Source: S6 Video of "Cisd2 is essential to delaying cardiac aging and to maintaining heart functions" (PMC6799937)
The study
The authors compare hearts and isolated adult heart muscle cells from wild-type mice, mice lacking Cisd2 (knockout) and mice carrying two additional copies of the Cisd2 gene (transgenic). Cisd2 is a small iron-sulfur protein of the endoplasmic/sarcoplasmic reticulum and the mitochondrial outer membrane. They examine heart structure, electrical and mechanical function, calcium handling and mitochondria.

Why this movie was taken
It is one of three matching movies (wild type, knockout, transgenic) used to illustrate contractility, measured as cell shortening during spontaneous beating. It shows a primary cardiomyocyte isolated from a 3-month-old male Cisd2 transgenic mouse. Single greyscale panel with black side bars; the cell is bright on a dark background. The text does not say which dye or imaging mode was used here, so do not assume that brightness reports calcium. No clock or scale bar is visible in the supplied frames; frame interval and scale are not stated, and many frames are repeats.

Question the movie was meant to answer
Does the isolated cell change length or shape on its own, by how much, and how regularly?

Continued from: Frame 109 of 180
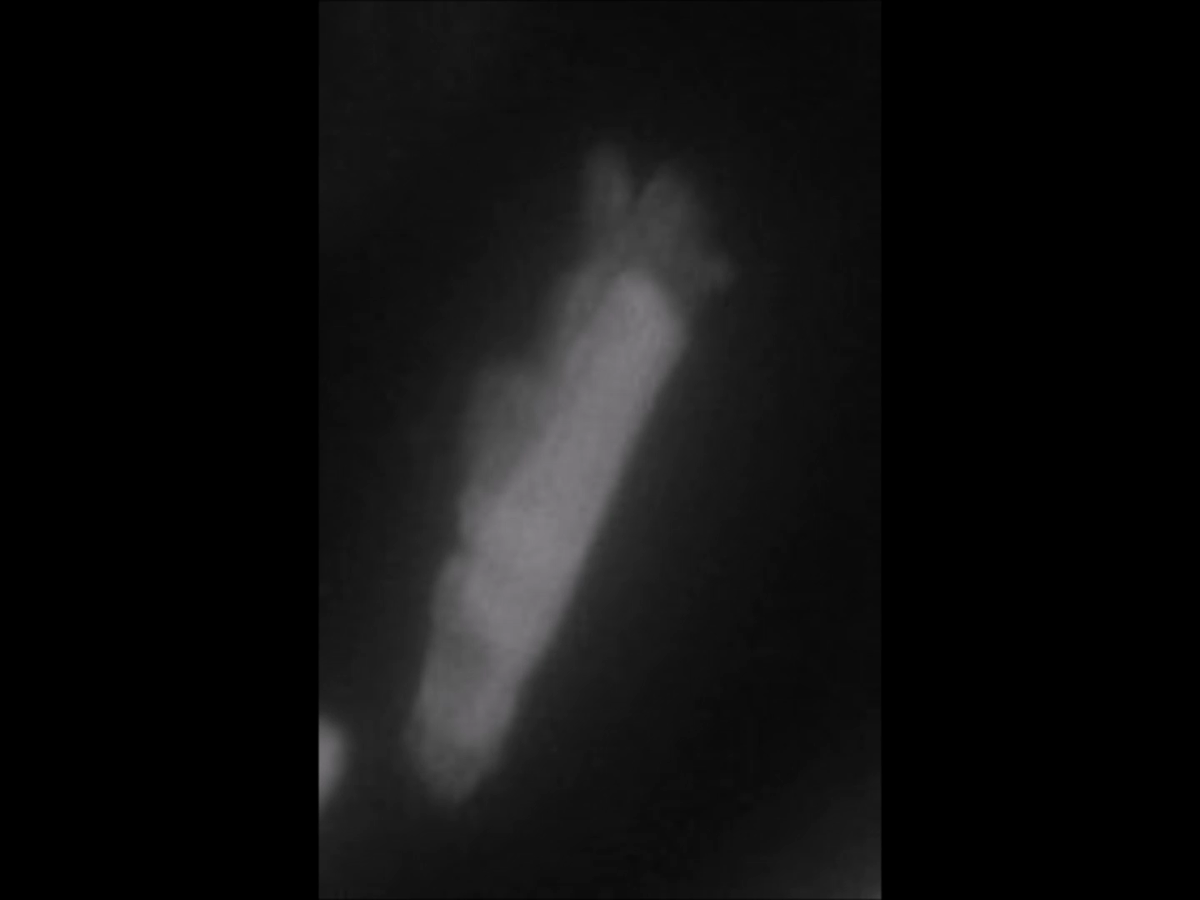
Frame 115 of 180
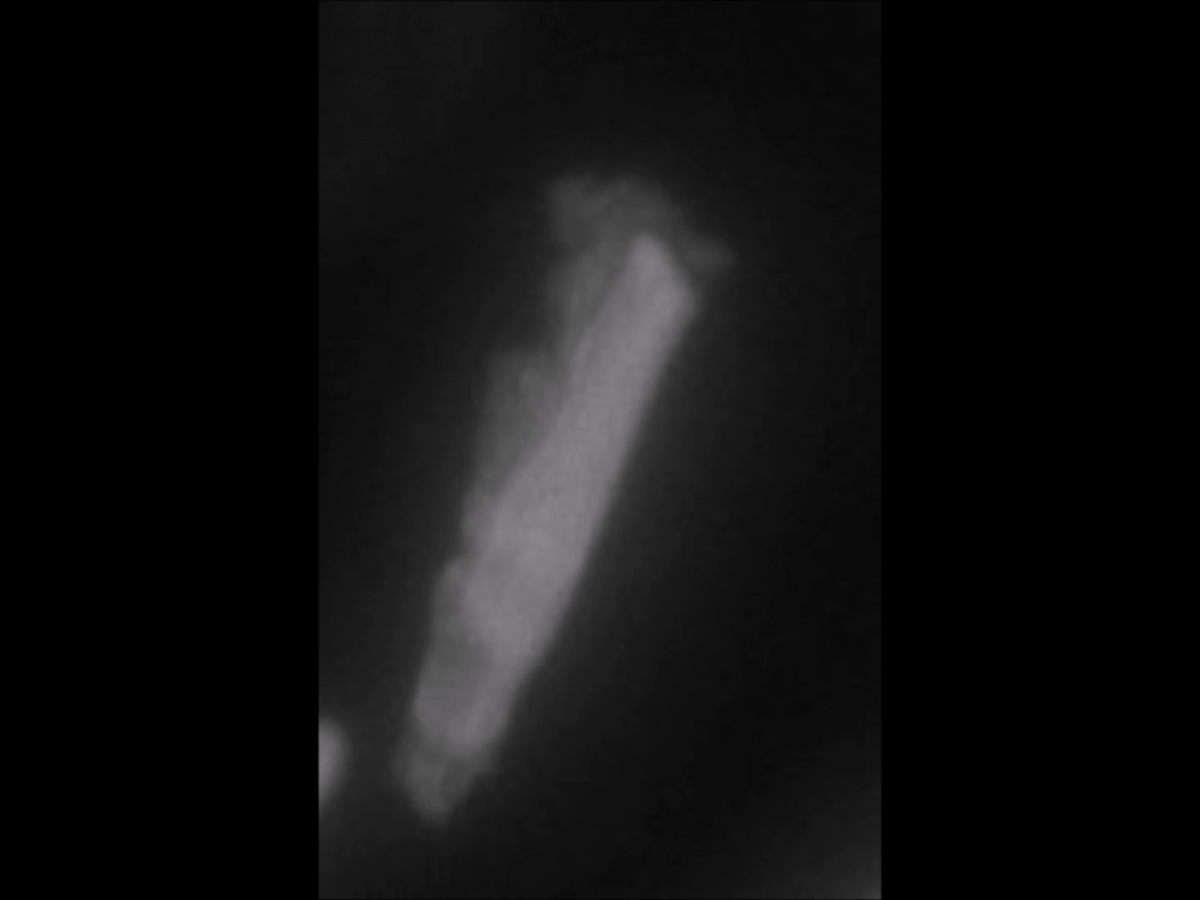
The main rod is relaxing along its whole length, reversing the broad contraction of frame 109. It lengthens by about ten percent. The part between the flank notch and the lobes gains about 12 percent and narrows, and the unforked half gains about seven. Calcium has probably fallen throughout the rod, through SERCA uptake and exchanger export, so cross-bridges detach and elastic recoil, including titin's, re-extends the sarcomeres. Recovery of both halves together suggests a more synchronous twitch than the handover at frame 85, though sampling is too sparse to exclude a fast wave.

The lobes do the opposite: their tips draw inward, swing sideways and lose their fork as the rod's tip advances toward them, roughly halving the gap. The faint flank step advances with the rod, so the faint layer beyond it shortens. This restores the case for separately timed contraction, in a branch or attached cell, that I weakened at frame 91, although bending out of focus could also foreshorten the lobes.

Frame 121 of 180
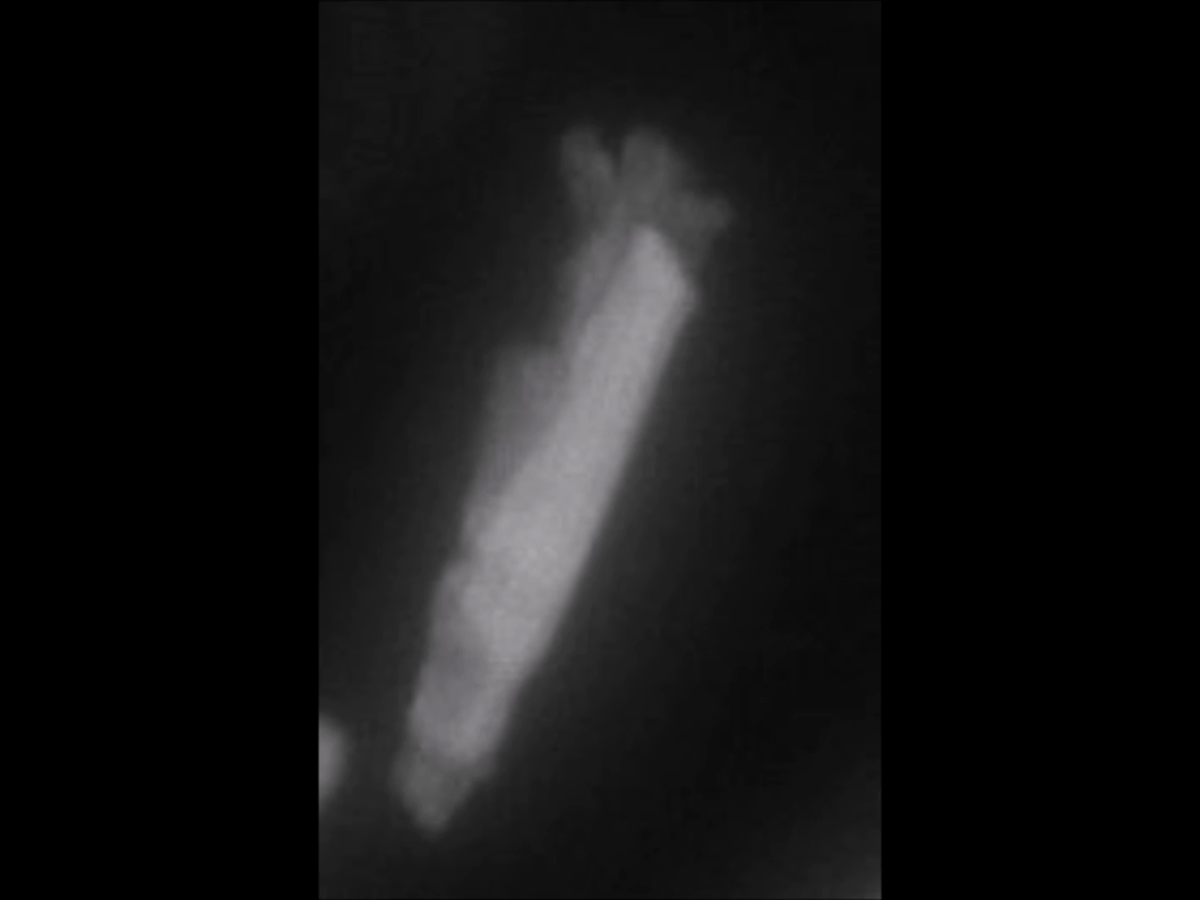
The lobes now re-extend while the main rod stays relaxed, completing a second, later movement at the forked end. The rod gains only two to three percent, shared by both tips, so its relaxation was nearly complete by frame 115. From frame 109 to here the order is rod contraction, then lobe shortening as the rod lets go, then recovery of the lobes. A calcium wave passing from rod to lobes would give this order, but so would an attached cell beating on its own, and between frames 91 and 109 the lobes moved first.

The stretch from the faint flank step to the lobe tips lengthens by roughly a fifth, more than either half of the rod has changed in any one step. The three-pronged outline sharpens as it happens, so bending or tilt probably adds to any real contraction, which tempers the case I made at frame 115. All parts now look extended together.

The cell also brightens abruptly, by about a fifth in the rod and in the lobes alike, while the edge neighbour hardly changes. Neither a lamp change nor the small change in shape explains that, so its own signal has recovered the level lost after the first frame. With an unknown dye the cause stays open. That the lobes change with the rod hints that they share its internal state, although light spreading from the rod could mimic this.

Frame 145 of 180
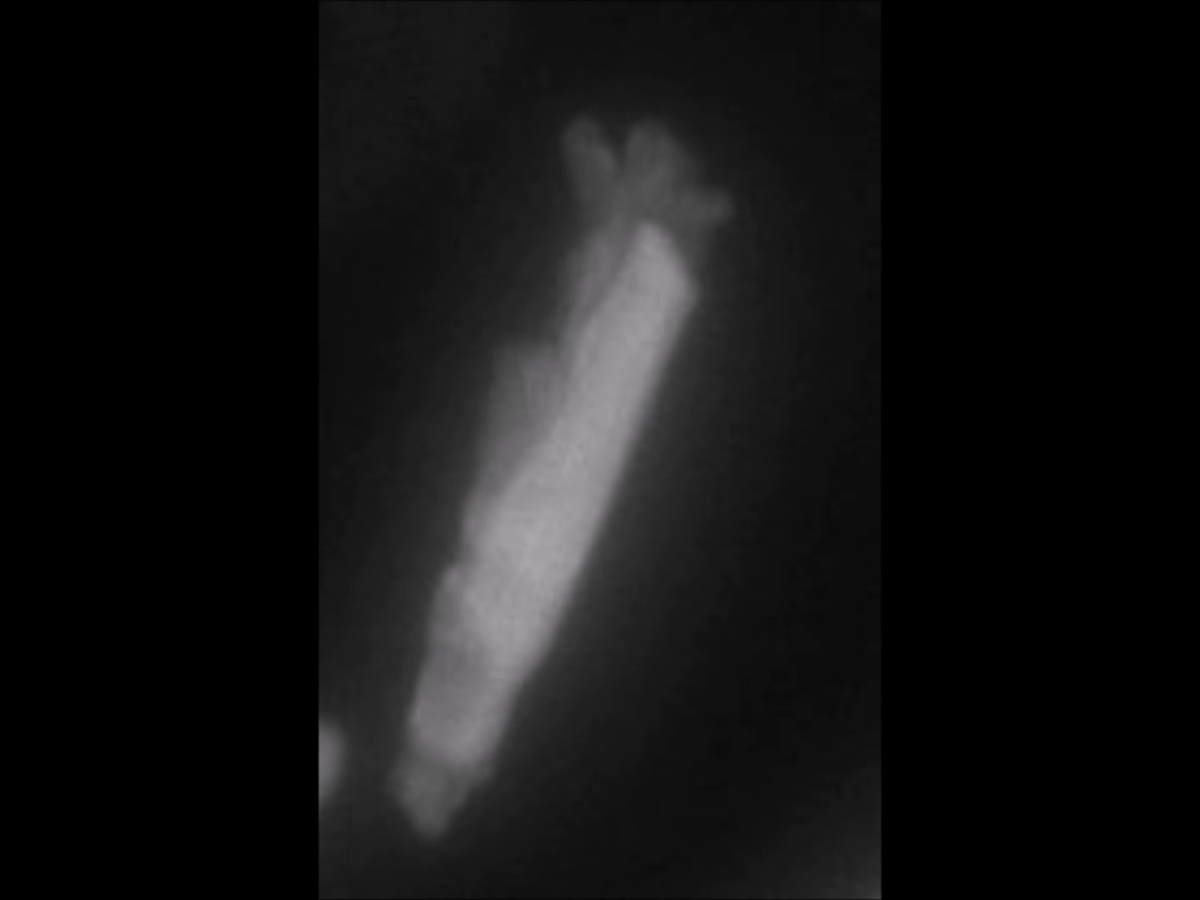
The cell is resting: no contraction appears in the rod or the lobes, and both stay extended. The rod lengthens by only about one percent, in small outward steps at both ends, and the lobes drift outward with it while keeping their fork. This slow creep is probably the tail of relaxation, as remaining calcium is cleared, the last cross-bridges detach and the cell's elastic and viscous parts settle. It is small enough that slight tilt could contribute.

The cell rests at about the length it held before frame 25, some eight percent shorter than in the first frame. That earlier hold was therefore probably its resting length too, rather than a half-finished relaxation, and a persistent contracture between the two is unlikely. The two rests differ in signal: the cell now stays bright, whereas before frame 25 it was about a fifth dimmer. Its internal state therefore probably changed after the run of contractions, though an unknown dye cannot say how. The lobes rest along with the rod, which fits a shared trigger but does not prove one.

After closely spaced contractions, such a long rest suggests an irregular rhythm, although repeated frames and a brief missed twitch leave its true duration uncertain.

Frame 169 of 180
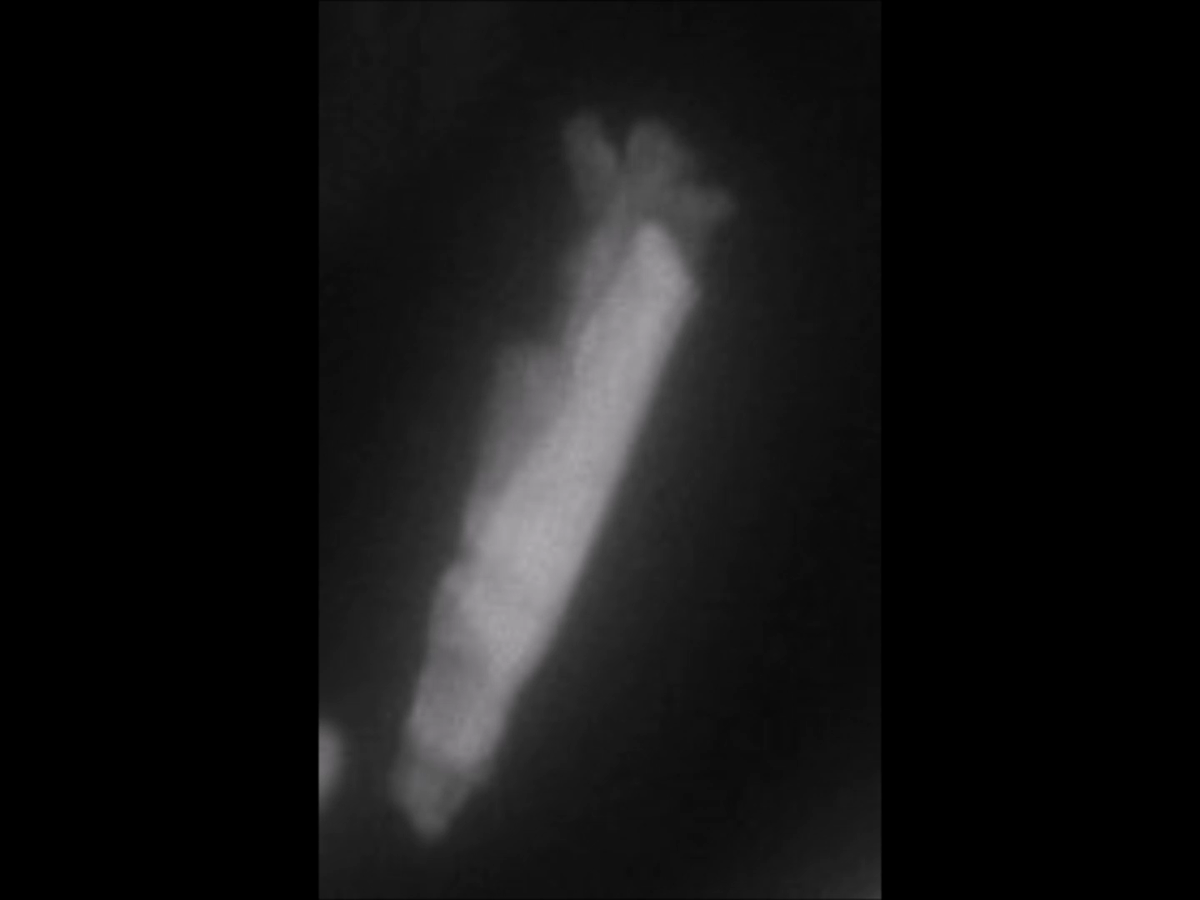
The cell stays at rest. Rod, flank notch and lobes keep their shape and focus from frame 145, with no twitch and no local shortening in either half, and length grows by less than one percent. The outward creep has slowed almost to nothing, which supports reading it as the tail of relaxation and this as the cell's settled resting length. Cytosolic calcium is probably low and steady, with SERCA and the exchanger balancing any leak, so few cross-bridges pull and passive elasticity, including titin's, sets the length. The cell also keeps the brighter signal it regained at frame 121, so that was a lasting change and not a flicker.

The pause now looks long beside the earlier run of closely spaced contractions, which strengthens the case for bursts separated by quiet periods over a steady beat. Repeated frames could stretch the apparent rest, and a brief twitch could still fall between samples. One cell's pause cannot be attributed to extra Cisd2.

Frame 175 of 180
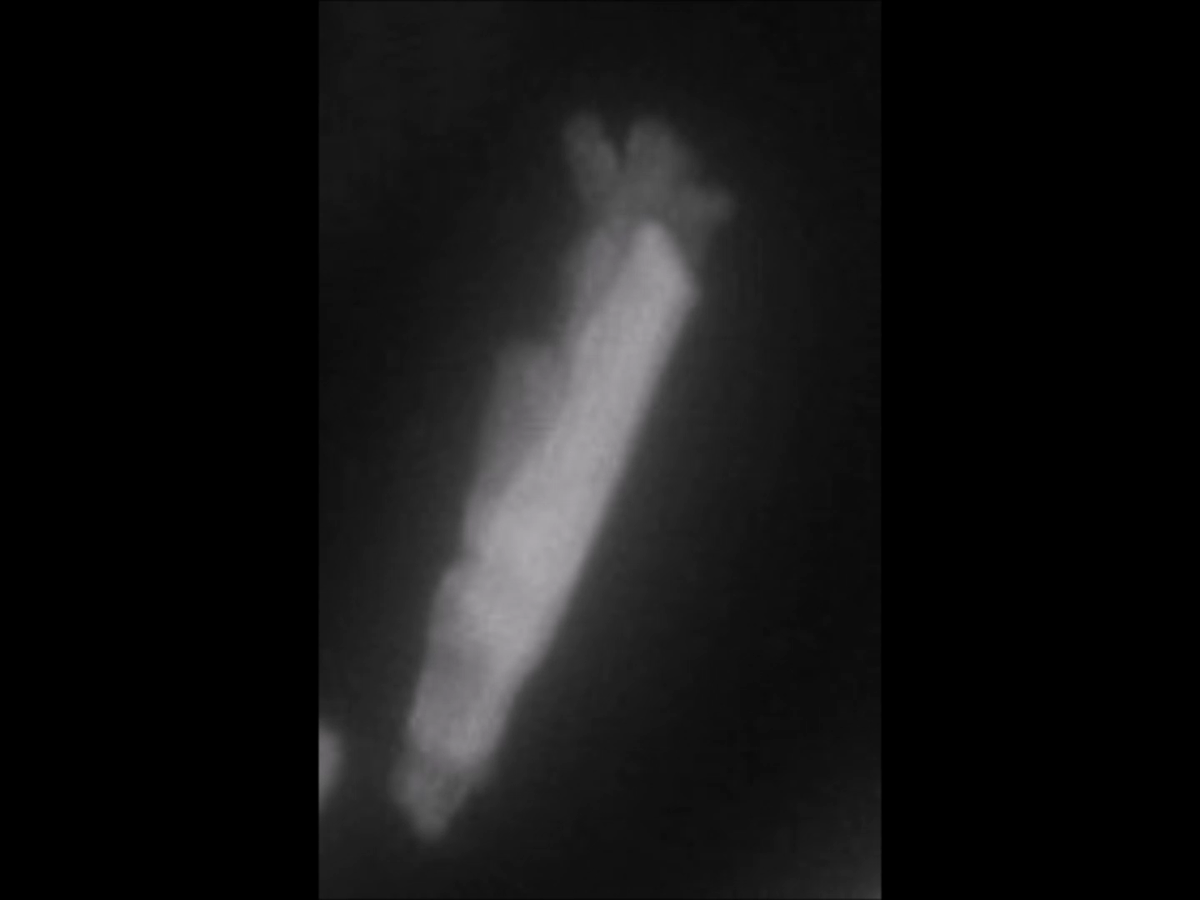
The cell is still resting. The rod's two tips, the flank notch and the forked lobes hold their places from frame 169, and neither half shortens or bulges. The slightly smoother texture inside the rod comes without any movement of its edges, so it gives no sign of local contraction.

The cell therefore holds its extended length without a slow rise in tension. Calcium probably remains low, with few cross-bridges attached and passive elasticity setting the length. Any small, local calcium releases are evidently too weak to shorten the cell visibly, though they could occur unseen.

This adds a little to the case for bursts of uneven contraction followed by quiet, rather than a steady beat. The rest does not show that the cell has stopped beating for good, since its true duration is unknown and another release could still follow.

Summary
An adult heart muscle cell shortens when calcium released from the sarcoplasmic reticulum lets myosin pull on actin; calcium removal and elastic recoil lengthen it again. This cell, carrying extra Cisd2 copies, starts as an extended rod (frame 1). It is about seven percent shorter by frame 7 and holds that length, then twitches and relaxes repeatedly (frames 25 to 121). Some contractions involve mainly one half of the rod: the lobe-side half at frames 25, 55 and 67, the unforked half at 49 and 79. Others engage both halves, as at frames 37 and 109. The forked lobes sometimes move out of step with the rod. From frame 127 to the end the cell is quiet, at nearly the same length it held before frame 25. Its own signal falls by roughly 15 percent after frame 1 and jumps back by about a fifth at frame 121, as the contractions end.

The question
The movie answers partly. The cell clearly changes length and shape by itself: the edge neighbour stays still while the rod shortens and re-lengthens (frames 25 to 31, 61 to 73 and 109 to 115). Twitches change rod length by roughly four to ten percent between successive images; frame 109, the shortest, is about 13 percent shorter than the late rest and 19 percent shorter than frame 1. Tilt and blur make these values approximate. The movie holds only 30 different images, each repeated for six frames. From frame 25 to 79 short and long states nearly alternate from one image to the next, so the beat is about as fast as the sampling and could be aliased. Full contractions then lapse until frame 109 and stop afterwards, so the activity as a whole is irregular. No beat rate can be given, and one cell cannot show what extra Cisd2 does.

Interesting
1. The two halves contract out of phase, most clearly from frame 49 to 55 and more weakly from 79 to 85. A calcium wave from the unforked end could do this, as could separate release sites. The study's calcium movie of another transgenic cell (S3) shows fronts sweeping along the cell, so waves occur in this preparation, and asynchronous release is known to activate myofilaments unevenly (PMC6209824). Moderately sure of the delay, less of its cause. Fast line-scan calcium imaging along the cell, with sarcomere tracking, would tell; tetracaine, which blocks ryanodine receptors, should abolish waves.

2. The lobes sometimes shorten as the rod relaxes (frames 109 to 121). They could be a late-activated branch or an attached cell with its own rhythm; bending is possible. Low confidence. Membrane staining, three-dimensional imaging and dye transfer through gap junctions could separate these.

3. The rod never regains its first-frame length: both the hold at frames 7 to 19 and the late rest are about six to seven percent shorter. Residual cross-bridge tension, raised resting calcium, or lasting tilt or slippage could explain it. The two rests match in length but the later is about a quarter brighter, so length and signal do not go together. In the wild-type and knockout companion movies the cell instead grows slightly brighter when shorter, so simple crowding of the dye on shortening does not explain the dimming here. Sure of the differences, unsure of the cause. Knowing the dye, measuring resting calcium and sarcomere length, then adding blebbistatin to block myosin would test for active tension; many cells per genotype are needed to link it to Cisd2.

